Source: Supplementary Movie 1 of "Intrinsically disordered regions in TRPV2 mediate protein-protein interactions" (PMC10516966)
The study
The authors image full-length rat TRPV2, a tetrameric channel, in membranes to examine its flexible N- and C-terminal regions, which are missing from cryo-EM structures. There are no cells: the protein was made in yeast, purified, reconstituted into soy polar lipids and deposited on mica.

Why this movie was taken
It is the overview of the sample, before higher-magnification imaging. A fine tip scans the surface in buffer (20 mM Hepes, pH 8.0, 150 mM NaCl) at room conditions; there is no fluorescence. Colour reports height: dark is low, bright is high (scale 0-9 nm in the matching figure). Per that figure, dark background is bare mica, the textured areas are membrane with TRPV2, and saturated white areas are probably unruptured small vesicles. Left: raw frames, 1 frame/s, with the clock in seconds (000 to 147). Right: the same field as a 3 s time average. Scale bar 20 nm.

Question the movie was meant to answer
What does the reconstituted membrane surface look like, can individual channels be made out, and what changes or stays the same over time?

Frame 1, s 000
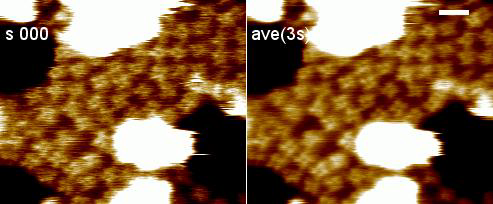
TRPV2 is a calcium-permeable cation channel built from four identical subunits. Each has six transmembrane helices, with S5 and S6 lining the shared central pore, and a large cytoplasmic portion whose ankyrin repeats form a skirt below the membrane. In cells and other assays, cannabinoids, 2-APB, strong heat or membrane stretch have been reported to open it. Here it sits purified in soy lipid on mica, with no activator mentioned, so the movie probes surface structure and motion rather than ion flow. The flexible N- and C-terminal regions, unresolved by cryo-EM, are the study's eventual target.

At the start, the proteoliposomes have mostly opened into a continuous membrane sheet that ends at sharp borders with bare mica. Tall bodies that exceed the height range are probably vesicles that have not ruptured. The sheet is crowded with protrusions, many roughly 10 nm across and separated by lower gaps, about the width expected of a TRPV2 tetramer. Individual channels are therefore probably distinguishable, more clearly in the 3 s average, where line-to-line noise and fast motion both blur out. Four subunits cannot be counted confidently in each, nor can I tell which face points up. One frame cannot show whether the channels diffuse or stay packed in place.

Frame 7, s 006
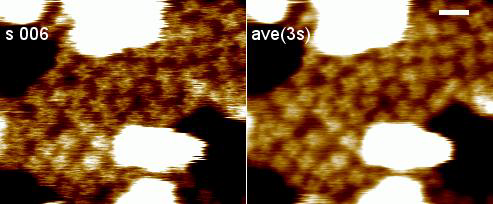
Most TRPV2 channels hold their places within the sheet. In the 3 s average, the mid-sheet cluster of protrusions and its surrounding gaps keep nearly the same arrangement for 6 s, apart from a few nanometres of shared drift. A protein diffusing freely in a fluid bilayer would travel hundreds of nanometres or more in that time, so crowding, contacts between neighbours or attachment to mica probably pins these channels. Their fine outlines change from second to second. Flexible cytoplasmic segments could contribute, but scan noise could too, so this is not evidence of gating.

The sheet's borders with mica also hold. The margins are less settled: a tall patch near the sheet's edge, beside bare mica, stands out until about 5 s and then drops toward the height of its neighbours, perhaps as loose material shifts. The adjoining unruptured vesicle, if that is what it is, reaches several nanometres farther over the mica, probably because it is soft and weakly held, or pushed by the tip.

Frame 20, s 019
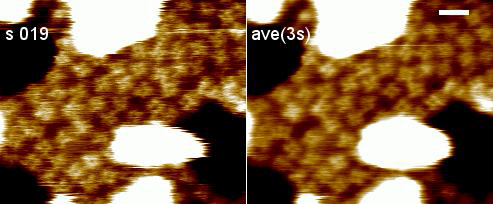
The TRPV2 channels remain locked in their packing for another 13 s, which strengthens the case that they are pinned rather than diffusing slowly. In the 3 s average, the mid-sheet protrusions keep the same neighbours and surround the same low gaps, with no clear exchange of places. The gaps also stay open, so channels are not closing in on them; they are probably lipid lying lower than the protruding protein. A further low gap appears by 7 s where the tall patch had stood near the sheet's edge, and it stays open. The patch was therefore probably loose material lying over this part of the sheet. Some channels appear lobed or faintly ring-like, but not consistently enough to count four subunits or identify a pore.

The sheet neither spreads over the mica nor retracts from it, so its edge is probably held by adhesion to the mica. The probable vesicle beside the bare mica is more mobile. It keeps its farther reach over the mica from about 7 to 18 s, so that shift was not a passing excursion, while its free end draws to a point at 15 s, is blunt by 17 s and tapers again by 19 s. A soft, weakly held body nudged by the tip would behave this way. It shows no sign of rupturing.

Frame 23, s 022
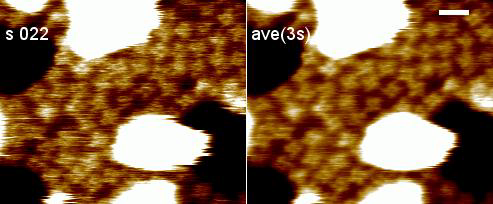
The TRPV2 channels stay pinned while the vesicle beside them settles into a broader shape. In the 3 s average, the mid-sheet channels keep their neighbours and gaps. One or two look ring-like around a lower centre in single scans, but a ring that does not persist in successive scans could be noise, so it cannot be read as a pore or as gating.

The probable vesicle is narrow and tapered in the raw scan at 19 s, about 26 nm across its short axis. It widens to about 34 nm by 21 s and 35 nm at 22 s, mostly toward the mid-sheet channels. Its mica-side end is blunt at 21 s and reaches out again at 22 s, so the end flickers while the broadening holds. A deformable body that tilts or re-settles on its support could do both. The tall body in the field's corner also draws back between 21 and 22 s, which hints at a change in tip contact, though two loose bodies moving by chance is possible. Neither event looks like rupture or fusion with the sheet; no new membrane appears around the lower vesicle.

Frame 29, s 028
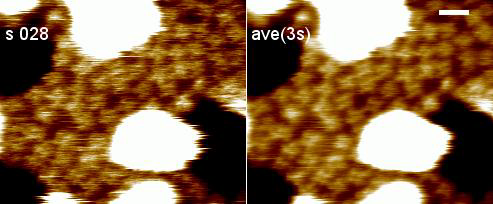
Two tall bodies, probably unruptured vesicles, keep reshaping while the TRPV2 channels between them stay pinned. The larger one, on the upper part of the sheet, had held a pointed corner. It rounds off between about 24 and 26 s, and its lowest margin shifts several nanometres away from the neighbouring mica and stays there through 28 s. This outlasts scan-to-scan flicker, so the body probably tilted or re-settled on its support. The vesicle beside the bare mica keeps its recent broad shape and widens slightly further, to nearly 39 nm across its short axis at 28 s, the widest yet, while its long axis is a little shorter. Neither visibly ruptures or adds membrane to the sheet.

In the 3 s average, most mid-sheet channels keep their neighbours. At the sheet's edge, however, one protrusion stands much taller at 26 s, then falls partway by 27 to 28 s without leaving its place. A loosely supported edge channel, a flexible terminal segment or attached debris could each do this; a single tall scan cannot tell them apart or show gating.

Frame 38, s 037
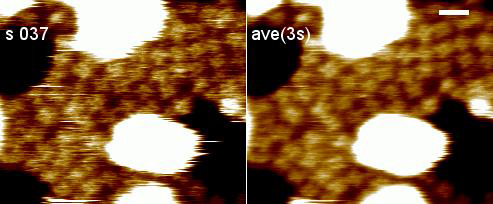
Loose, tall material at the sheet's border gathers into a compact body while the TRPV2 channels around it stay put. Through about 32 s it is an uneven, streaky margin beside the bare mica, running out of the field and only partly beyond the height range. From 33 to 34 s it is more compact, and by 37 s it is a rounded, saturated body a little over 10 nm across. It could be curled or detached membrane, an aggregate or a small vesicle, perhaps shifted by the tip or drawn in from beyond the field. A single channel rising there is unlikely, because it exceeds the roughly 9 nm height range.

The neighbouring probable vesicle keeps its broad form; its edge next to the mid-sheet channels withdraws by only about 2 nm, and its sheet-side end has been tapered since about 34 s, without rupturing. Nearby low gaps and the edge protrusion keep their places. Channel outlines blur around 32 to 35 s and recover by 36 to 37 s without rearranging, probably through tip contact. The edge protrusion's height still flickers, giving no evidence of gating.

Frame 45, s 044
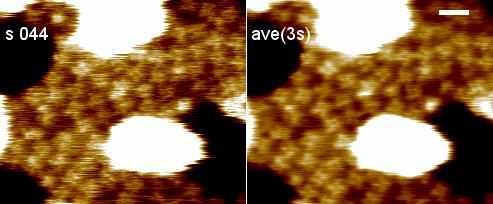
One of the probable vesicles, the tall body crossing the lower border of the field, disappears between 43 and 44 s. Membrane bearing TRPV2-like protrusions is exposed in its place, lying visibly lower than most of the sheet and matching the low fringe already visible beside it next to the mica. The small tall feature on the same border vanishes too, so the two may have belonged to one larger object outside the field. Fixed neighbouring landmarks rule out drift. The vesicle may have been swept off membrane that was already there, or have burst and flattened. Its abrupt loss without visible spreading, and the match to the neighbouring fringe, favour detachment but do not settle it.

Most channels keep their places. The edge protrusion has become compact and tall since about 42 s and remains so at 44 s, more persistent than its earlier flicker; a mid-sheet protrusion, streaky from 39 s, is also clearer. Lifted channels, exposed flexible segments or debris could explain either. The border body gathered by 37 s smears outward again, so that compaction was temporary.

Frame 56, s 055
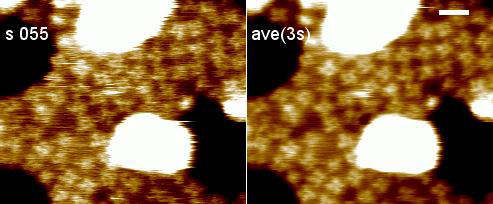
The sheet's upper surface becomes easier to read as loosely held bodies shift or leave while the TRPV2 channels stay packed. Contrast between channels and gaps climbs from about 48 s, and by 55 s the 3 s average shows crisper, lobed protrusions beyond the upper vesicle, several roughly cross-shaped, as expected for tetramers. A firmer sheet or sharper tip contact could explain this as well as any protein change, and it is not evidence of gating.

A tall body at the field's side border shrinks from 46 s and is gone by 49 s, exposing channel-studded membrane; detachment is likelier than fusion, as no new sheet spreads. The upper vesicle lurches outward at 50 s, stays about a quarter larger in visible footprint through 54 s, then draws back at 55 s with a slanted margin. In that same second the lower vesicle's mica-side end retreats about 7 nm and becomes blunt. Two separate bodies changing together suggests one altered tip contact rather than independent rupture or fusion.

The edge protrusion stays tall, while the mid-sheet one is streaky again. The small lower-border body returns from about 46 to 53 s, so its loss at 44 s was not permanent, weakening my suggestion that it belonged to the vanished vesicle.

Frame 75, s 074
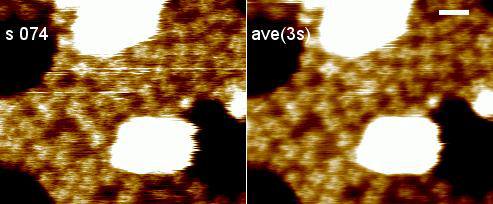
The TRPV2 channels keep their packing for another 19 s, so what pins them also holds over tens of seconds. In the 3 s average, the same mid-sheet neighbours surround the same main low gap, and the sheet's large borders with mica stay put. The crispness gained by 55 s is largely kept: channel outlines beyond the upper vesicle remain lobed at 64 and 68 s, and at 74 s scan streaks obscure some of them with little loss of underlying contrast. Because this clearer state lasts while the arrangement is unchanged, it fits steadier tip contact or sheet support better than a brief change in the protein.

The probable vesicles deform without visibly rupturing. The lower one loses its domed, lopsided outline and is blocky by 74 s, mostly after 68 s, while its footprint changes little. The upper one regains a slanted margin with a lower corner. The tall body in the field's corner withdraws from view at 68 to 69 s, uncovering low-lying membrane beside the mica.

The edge protrusion stays tall and compact for nearly all of this time. The mid-sheet protrusion is tall and blob-like at 64 and 68 s but streaky and fainter by 74 s, and a modest bump stands between the two. A mobile terminal segment or loosely attached debris could explain either.

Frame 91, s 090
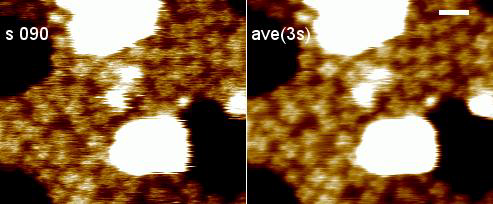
A tall, two-lobed body builds up over the mid-sheet TRPV2 channels, at the site of the previously flickering protrusion. That site is only streaky at 77 s, holds a compact blob at 79 to 84 s, and weakens somewhat at 85 s. A second tall patch then stands toward the upper vesicle by 87 s, and by 89 s the two form one body about 28 nm long near the top of the height range; at 90 s two lobes are still visible within it.

This spans several channel widths, so it weakens my earlier suggestion of a mobile terminal segment on one channel. Loosely bound lipid or protein collecting on the sheet, perhaps swept there by the tip, is likelier; local lifting of the membrane is also possible. Neither would indicate gating.

The surrounding channels and the low gap keep their arrangement, so the disturbance is local. The edge protrusion stays compact, apart from a second tall patch beside it in the single scan at 86 s, which also looks like passing loose material. The upper vesicle's lower end rounds around 79 to 82 s, then slants again, while the lower vesicle gains a rounder sheet-side shoulder; neither visibly ruptures.

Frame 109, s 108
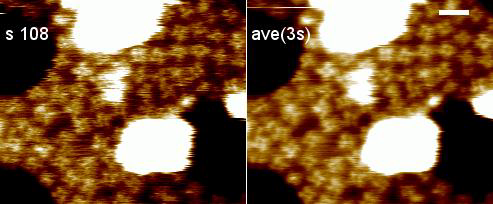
The tall material over the mid-sheet TRPV2 channels separates into an anchored part and a mobile part, then gathers again. Its lower lobe stays over nearly the same channels throughout. The other lobe shifts sideways at 93 s, becomes streaks nearer the upper vesicle at 95 to 99 s, and is only a faint streak by 103 s. By 105 s tall, streaky material stands against the anchored lobe again, and at 108 s the two form one body about 22 nm long. The two lobes at 90 s were therefore in contact rather than stably joined. This mobility favours loosely held lipid or protein, probably pushed by the tip, over local membrane lifting, though I cannot tell whether the same material returned.

The surrounding channels keep their packing, with shared drift of only about a nanometre. In the 3 s average, lobed outlines beyond the upper vesicle remain about as clear as they were after 55 s, even while loose material moves nearby. A change confined to that material would leave the array untouched in this way; it is not evidence of gating. The upper vesicle's lower end flattens, slants and rounds again without rupturing.

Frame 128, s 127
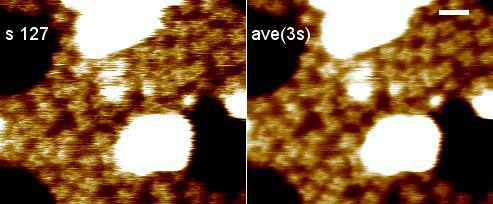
A second channel-sized site on the TRPV2 sheet grows taller without its neighbours moving. Between the mid-sheet tall body and the edge protrusion, a modest bump, already visible at times since about 55 s, flashes taller at 117 s and then stays tall and compact, about 7 nm across, from 121 through 127 s. It rises in place, with no visible streak leading to it. A lifted channel or an exposed flexible terminal segment is therefore plausible, but loose material sticking there is too, given the mobile body nearby. Height alone does not show gating.

The mid-sheet body keeps its anchored lower lobe. The lobe nearer the upper vesicle is streaky but repeatedly tall, and at 116 s the two again form one body about 28 nm long before separating, as loosely held material would. The ridge linking the edge protrusion to the lower vesicle's shoulder is gone by 118 s, leaving the protrusion as a separate, round bump.

The lower vesicle's sheet-side shoulder becomes more slanted, and the upper vesicle regains its pointed end. Neither visibly ruptures, and the surrounding channels keep their packing.

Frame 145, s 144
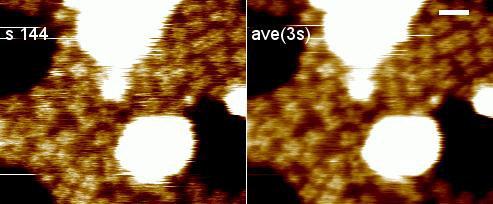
The upper vesicle reaches toward the tall body over the mid-sheet TRPV2 channels, and by 144 s the two appear joined at a narrow neck. The vesicle's slanted lower margin holds through about 143 s, with its corner sharpest around 141 s, and then bridges the gap to the tall body within one scan, while the anchored lobe stays over the same channels. Contact or a tip-drawn bridge of loose lipid is likelier than confirmed fusion, because saturated heights hide any boundary. In the same scan the lower vesicle bulges about 5 nm along its lower margin. This simultaneous change, with new scan streaks crossing bare mica, suggests altered tip contact or pushing; no new membrane appears.

The second tall site stays raised until about 132 s, drops in the single scan at 133 s, returns at 134 to 135 s, and fades toward sheet height by 139 s. Its rise was temporary, but its end was a flickering decline. The edge protrusion shrinks after about 136 s and partly recovers by 144 s. Detaching debris or flexible segments could explain both, but neither shows gating. Elsewhere the channels keep their packing, so even these disturbances do not dislodge the array.

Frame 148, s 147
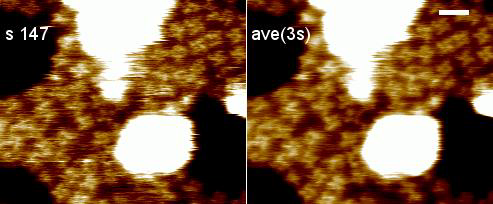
The lower vesicle recovers from its bulge within about 2 s, as a soft, intact body would. Its lower margin has drawn back by 146 s, leaving only a thin strip beside it at 147 s. The streaks across bare mica also fade, which supports a brief disturbance of tip contact over vesicle rupture.

The link between the upper vesicle and the anchored mid-sheet body is streaky and changes from scan to scan, with a thin break at 147 s. It is probably loose lipid or protein dragged by the tip; a stable fused neck should hold its outline better. A tall patch reappears between the edge protrusion and the lower vesicle's shoulder, so the loss of that ridge by 118 s was reversible too.

The TRPV2 channels keep their packing to the end. Over 147 s, this sheet is a nearly immobile array with many individual channels discernible, while vesicles and loosely held material cause most of the visible change. Terminal-segment motion and gating remain unresolved at this magnification.

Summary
TRPV2 is a four-subunit cation channel whose flexible cytoplasmic termini are unresolved by cryo-EM. Here, purified channels lie crowded in a soy-lipid sheet on mica, with no stated activator. At 0 s the sheet already has sharp borders and protrusions about 10 nm wide, spaced roughly 12 to 13 nm apart. For 147 s most keep their neighbours: about nine in ten of the protrusions mapped at 56–73 s are still within 3.5 nm of their places at 126–142 s. Crowding, protein contacts or mica adhesion probably pins them.

Softer, looser bodies cause most of the change. The lower vesicle broadens by about a third at 19–23 s, then shortens abruptly at 55 s as the upper one also draws back. Tall bodies at the field's borders leave at 43–44 s and 46–49 s, exposing membrane with channel-like protrusions, which favours detachment over fusion. Channel outlines beyond the upper vesicle sharpen between about 48 and 56 s and stay mostly clearer for the next 80 s, probably through tip contact or sheet support. Loose material gathers over mid-sheet channels by 89 s, separates, regathers by 108 s and links intermittently to the upper vesicle from 144 s. A second site is clearly tall at 121–132 s and fades, flickering, by 139 s.

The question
The movie answers this partly. The surface appearance is clear: a crowded, textured sheet bordering mica, with taller bodies on or beside it. Many individual channels can be discerned, best in the 3 s averages after 55 s, where several beyond the upper vesicle look lobed or cross-shaped, as a tetramer should. Four subunits cannot be counted reliably in each, and the exposed face remains unknown. Comparing 0, 22, 55, 108 and 147 s shows the packing and main mica borders persisting, while vesicle outlines, loose material and some local heights change. Terminal-segment motion and gating are not resolved.

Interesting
1. The channels do not close in on a lower gap within the array, which is clear at 0, 22, 55 and 108 s. It may be a lipid patch within a jammed or adhered network. I am confident the packing is stable, but unsure why. Varying the lipid-to-protein ratio and imaging on a cushioned support would separate crowding from mica adhesion.

2. The lobed outlines sharpen at about 48–56 s without rearranging, just after border bodies leave and while both vesicles shift. Tip contact or sheet support probably changed; a more ordered exposed face is possible but weakly supported. Stepping the imaging force up and down, with face-specific antibodies and simulated topographs, would test this.

3. Certain channel-sized sites stay tall for seconds to tens of seconds: the edge protrusion mostly from about 42 s to after 136 s, and the second site at 121–132 s after a lower, flickering rise since about 55 s. Exposed termini, lifted channels or debris could do this; confidence in any one is low. Terminal-deletion channels, terminal tags and protein-free membranes would discriminate.

